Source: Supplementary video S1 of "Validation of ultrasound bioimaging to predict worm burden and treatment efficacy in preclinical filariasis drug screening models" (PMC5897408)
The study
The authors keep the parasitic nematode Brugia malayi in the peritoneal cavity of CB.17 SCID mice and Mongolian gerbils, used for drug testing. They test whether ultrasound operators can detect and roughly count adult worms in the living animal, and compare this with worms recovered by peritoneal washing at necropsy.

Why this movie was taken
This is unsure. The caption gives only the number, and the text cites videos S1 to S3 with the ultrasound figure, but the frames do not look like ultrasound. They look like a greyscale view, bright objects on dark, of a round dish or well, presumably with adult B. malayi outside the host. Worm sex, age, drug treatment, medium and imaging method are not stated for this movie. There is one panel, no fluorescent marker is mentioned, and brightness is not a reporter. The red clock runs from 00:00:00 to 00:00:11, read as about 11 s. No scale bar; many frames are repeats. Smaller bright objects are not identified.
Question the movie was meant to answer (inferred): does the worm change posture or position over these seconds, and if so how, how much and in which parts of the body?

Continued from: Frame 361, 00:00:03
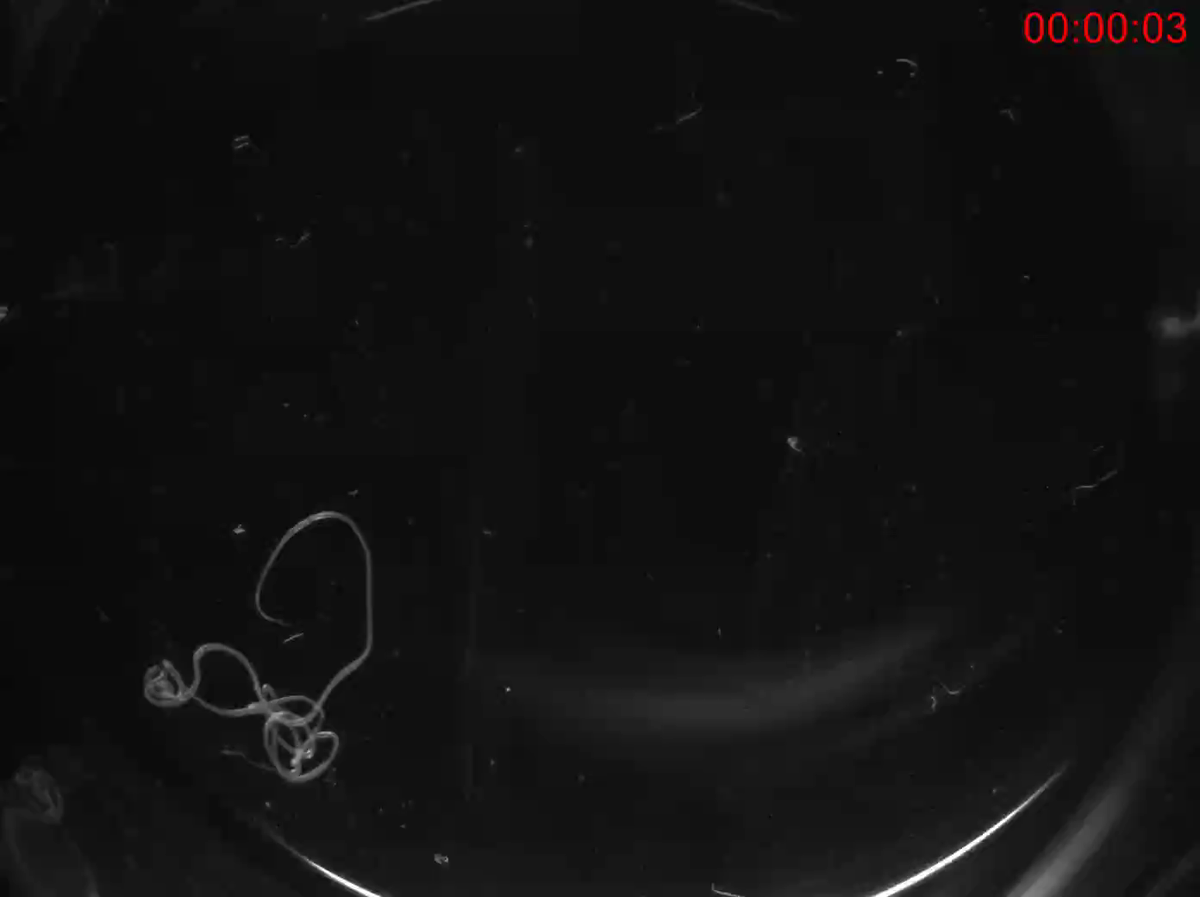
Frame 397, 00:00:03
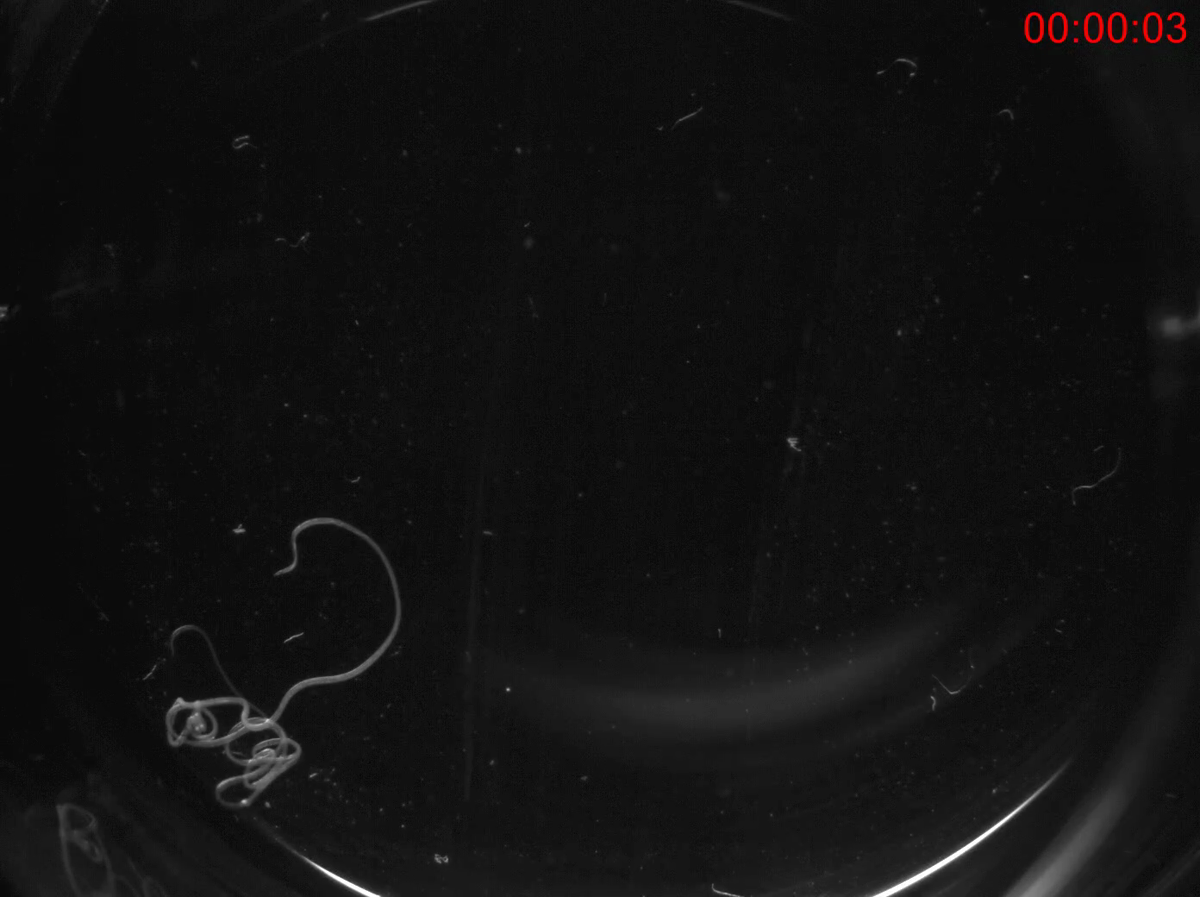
The worm opens and recloses its long end, then reverses the curvature near the tip. The inward curl opens to a wide arch and narrows to a hairpin, which fades until the outer part is almost straight. A bend beside the knot, already present while the hairpin lasted, meanwhile sharpens to a corner. The hairpin therefore need not have slipped down the body; separate regions could be relaxing and contracting side by side. The end then arches again, but its last stretch now bends the opposite way. Muscle on both sides of the body is therefore probably active in turn, as elastic recoil alone would not carry the tip past straight.

The small ball stays near the dish wall and loosens into a loop around a tight core. Two strands keep joining it to the knot, which favours a wound mid-body region.

A slender end pokes from the knot, shortens, then extends and hooks independently of the long end. It is probably the tapered other end of the same worm, because no third free end is seen.

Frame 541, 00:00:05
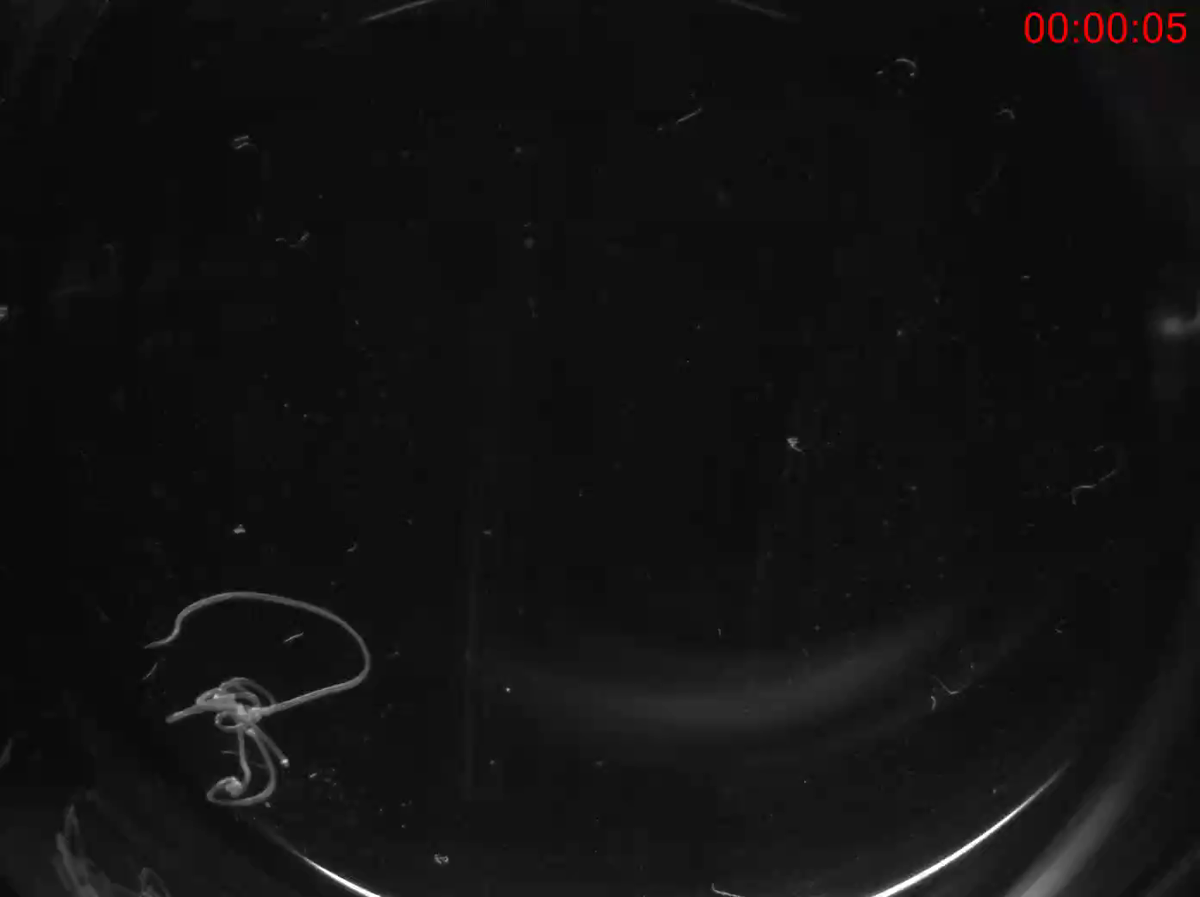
The worm repeats its curling and reaching along the long end, so the activity looks recurrent rather than like isolated twitches. In about 1.4 s, the end hooks in, flings out almost straight, closes into a ring, opens to a hairpin, curls again until its tip crosses its own base and closes into a long loop, then reopens as a wide arch. It then lowers over the knot with its tip bent the opposite way again. That returning reversal fits activity on both sides of the body, although no direction of travel can be read for the bends.

The knot packs tight, spreads into broad loops and finally bunches up, with strands stretching from it toward the dish wall. Two of them enter a small, tight coil that is visible again after each rearrangement. Seen from the side it is a short stack of turns and seen end-on a small ring, so it is probably a tight helix in the mid-body that keeps its shape while turning in space.

The slender second end bends back as a dimmer loop, which fits the other end of one worm.

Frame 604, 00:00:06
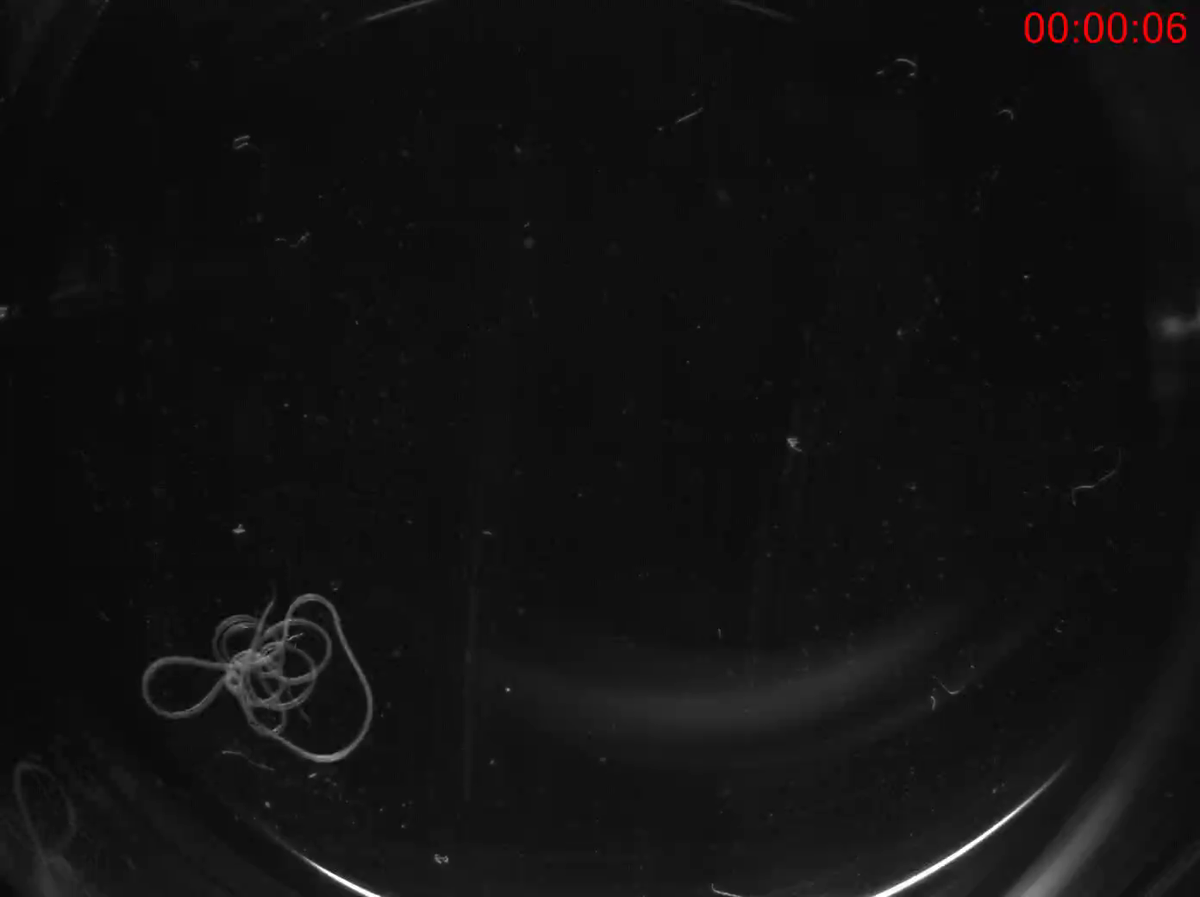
The worm bends opposite ways along its long end at the same moment, the clearest sign yet that both sides of the body wall work locally and in coordination. The end first curls shut near its tip, opens to a broad arch, then reaches away from the knot almost straight. Next it folds sharply near the knot while the outer part curves the other way, making an S with a crossed loop. The strongest bend appears nearer the base in the later views, which would fit a bend spreading from the tip. The views are at least 0.1 s apart, however, and earlier this worm changed its whole curl in about that time, so they may be separate bends. Elastic recoil alone would probably not produce paired opposite curves.

The knot packs into a dense ball as the end extends, then springs into wide loops, and the long end is finally drawn in. The tiny coil reappears as a small ring, then is hard to separate from the crowded centre. A slender tip keeps emerging beside the knot, probably the worm's other end. The faint loops at the dish wall are probably a reflection and should not be counted.

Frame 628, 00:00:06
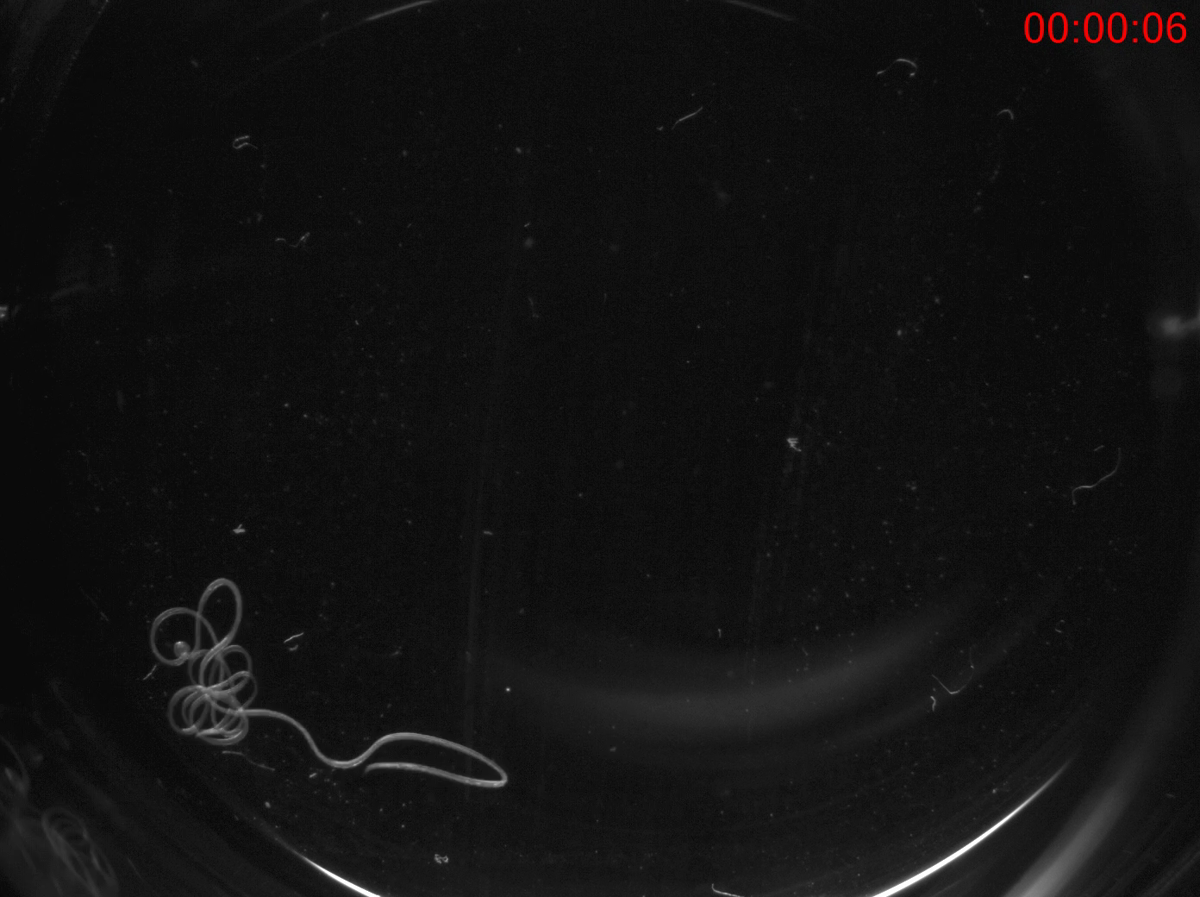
The worm relaxes its central knot into a chain of loops while flinging its long end away, and for the first time much of the body can be followed as one thread. The broad loop opens, a corner forms behind the tip, and the end then reaches away from the knot in an S-curve, the corner now sharpened into a hairpin. That bend stays at roughly the same distance from the tip, so no tip-to-base wave is evident here. The knot shifts toward the dish wall as the end extends, perhaps partly in reaction to the throw.

The tiny coil emerges still wound, set into the edge of a wide loop, with the body entering it on one side and leaving on the other. That supports the mid-body reading over a male's coiled tail: one short stretch stays tightly contracted, or otherwise held, while the loops on both sides of it open. Short fragments stay behind when the knot moves off, so debris beside the knot must be told apart from the moving slender tip. One worm is the simpler reading, although crossings still hide part of its path.

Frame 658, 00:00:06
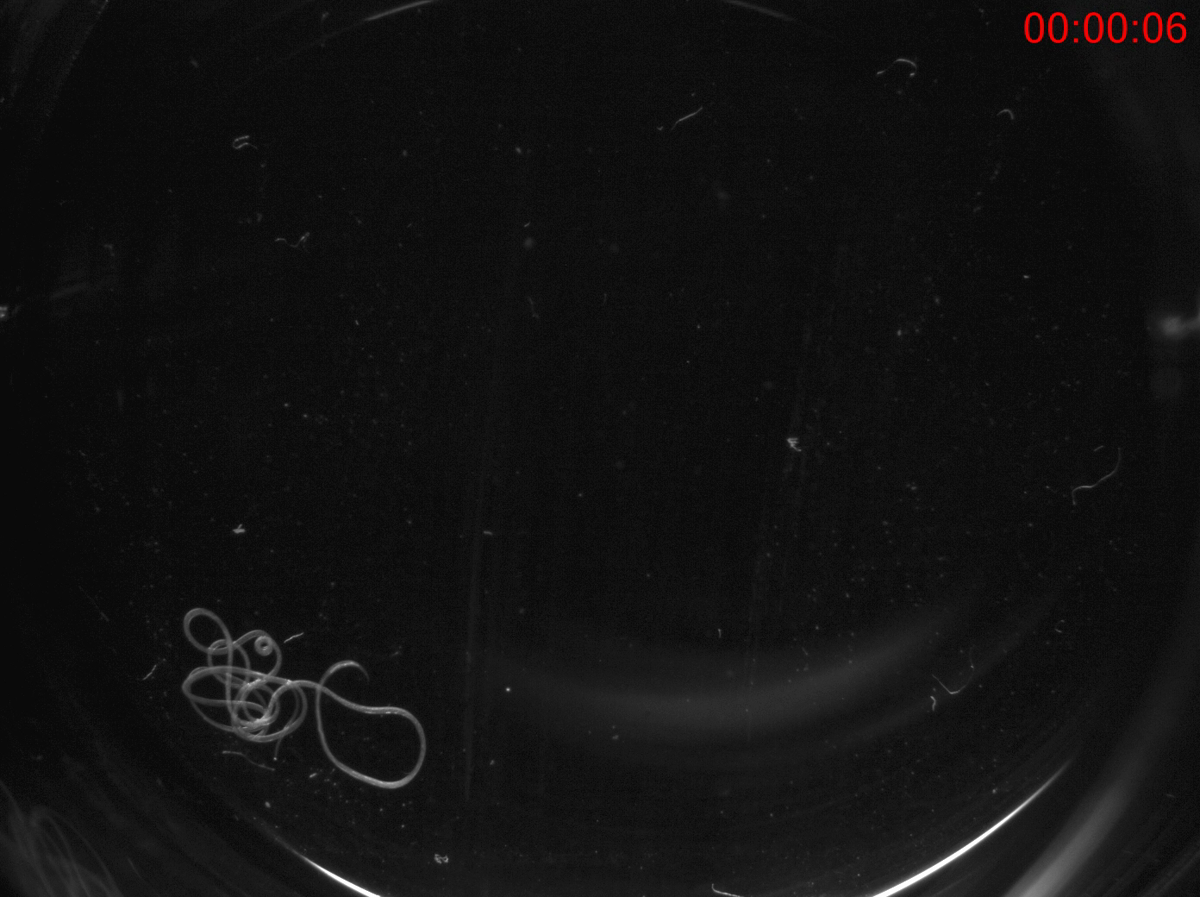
The worm draws its thrown-out end back into a wide loop, apparently by spreading one-sided contraction along the body rather than switching sides. The end first swings toward the dish wall, almost straight up to a sharp hairpin near its tip. The hairpin then opens into a broad, round curve, and the tip hooks back near the worm's own body. The curve turns the same way throughout, so the muscle bending that side has probably stayed dominant while tension eased at the fold and rose beside it. The alternation seen in earlier cycles is not evident here.

The chain of loops meanwhile crowds together and reopens into wider, overlapping ones. The tiny coil shows again as a tight ring with the body running in and out of it, still wound.

A slender tip with a bright end now projects beneath the knot, separate from the stationary fragments. With the long end that makes two free ends, which is what one worm should show, since the coil lies within the body and does not count as a third.

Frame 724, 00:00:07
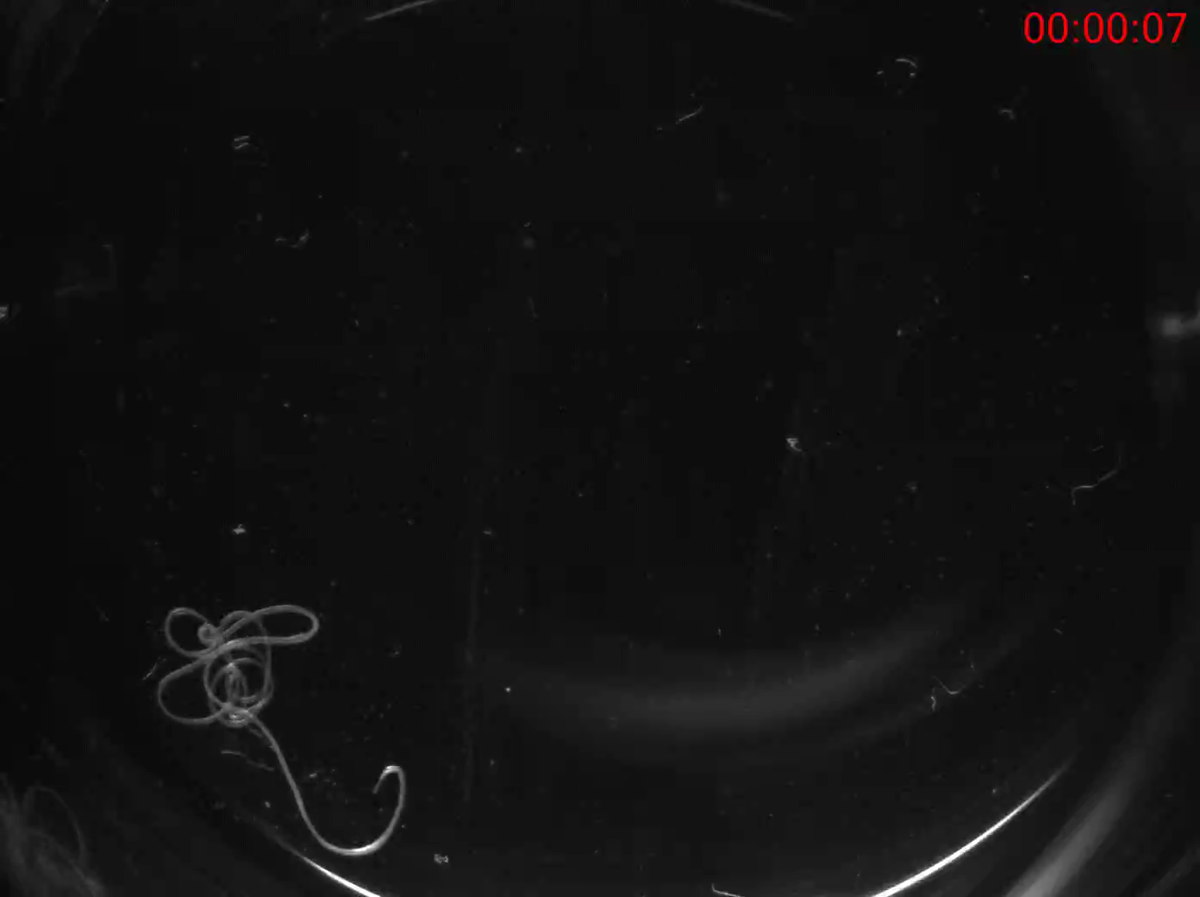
The worm changes the side toward which its long end bends, and then works that side repeatedly. The one-sided loop first opens into a wide sweep beneath the knot, then tightens near its tip into a ring beside the dish wall. The end next swings across and points away from the knot's far side, almost straight beyond a sharp corner. From there it hooks, closes to a ring, reopens as a V and widens into a J, now curving the opposite way. Opposing muscle has probably taken over, since recoil alone would not build the reverse bend, but the switch passes through a narrow V, so a roll of the body could also contribute.

The knot packs tight as the end is thrown out, then relaxes into wide loops. The tiny coil keeps its tight core while the turn around it loosens, so tone is graded along the body. Two strands link this region to the knot, as expected of a mid-body coil. The slender tip beneath the knot does not clearly return, and fixed fragments lie there.

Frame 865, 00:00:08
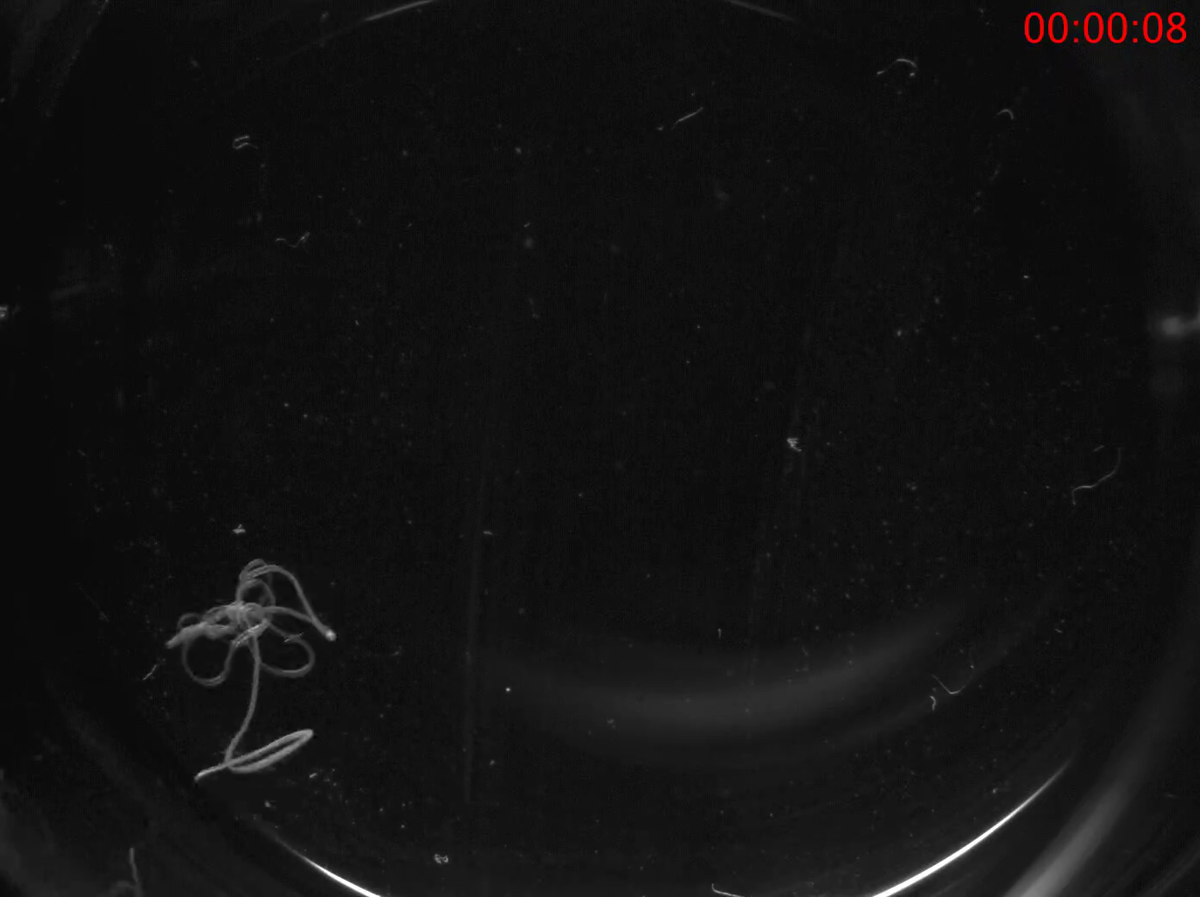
The worm keeps opposing bends side by side along its long end, then coils that end partly out of the viewing plane. In about 1.4 s, the J sharpens to a fold near the dish wall and is joined by opposite bends nearer the knot, which deepen into a zigzag. Individual bends cannot be followed securely, so their direction of travel is unknown. The tip then folds across itself, opens into a hook and closes into a flattened loop beneath the knot. That loop and several in the knot now look narrow, probably because they are tilted and seen nearly edge-on, perhaps as the body twists.

The knot releases a long loop that carries the tiny coil out toward the dish wall. The body enters the coil on one side and leaves on the other, so it is still a mid-body winding, and it stays tight as the knot packs and reopens, until crowding hides it. A slender tip reaches briefly from the knot's other side, past a fragment that stays fixed throughout, and withdraws. With the long end it makes two ends, so one worm fits best.

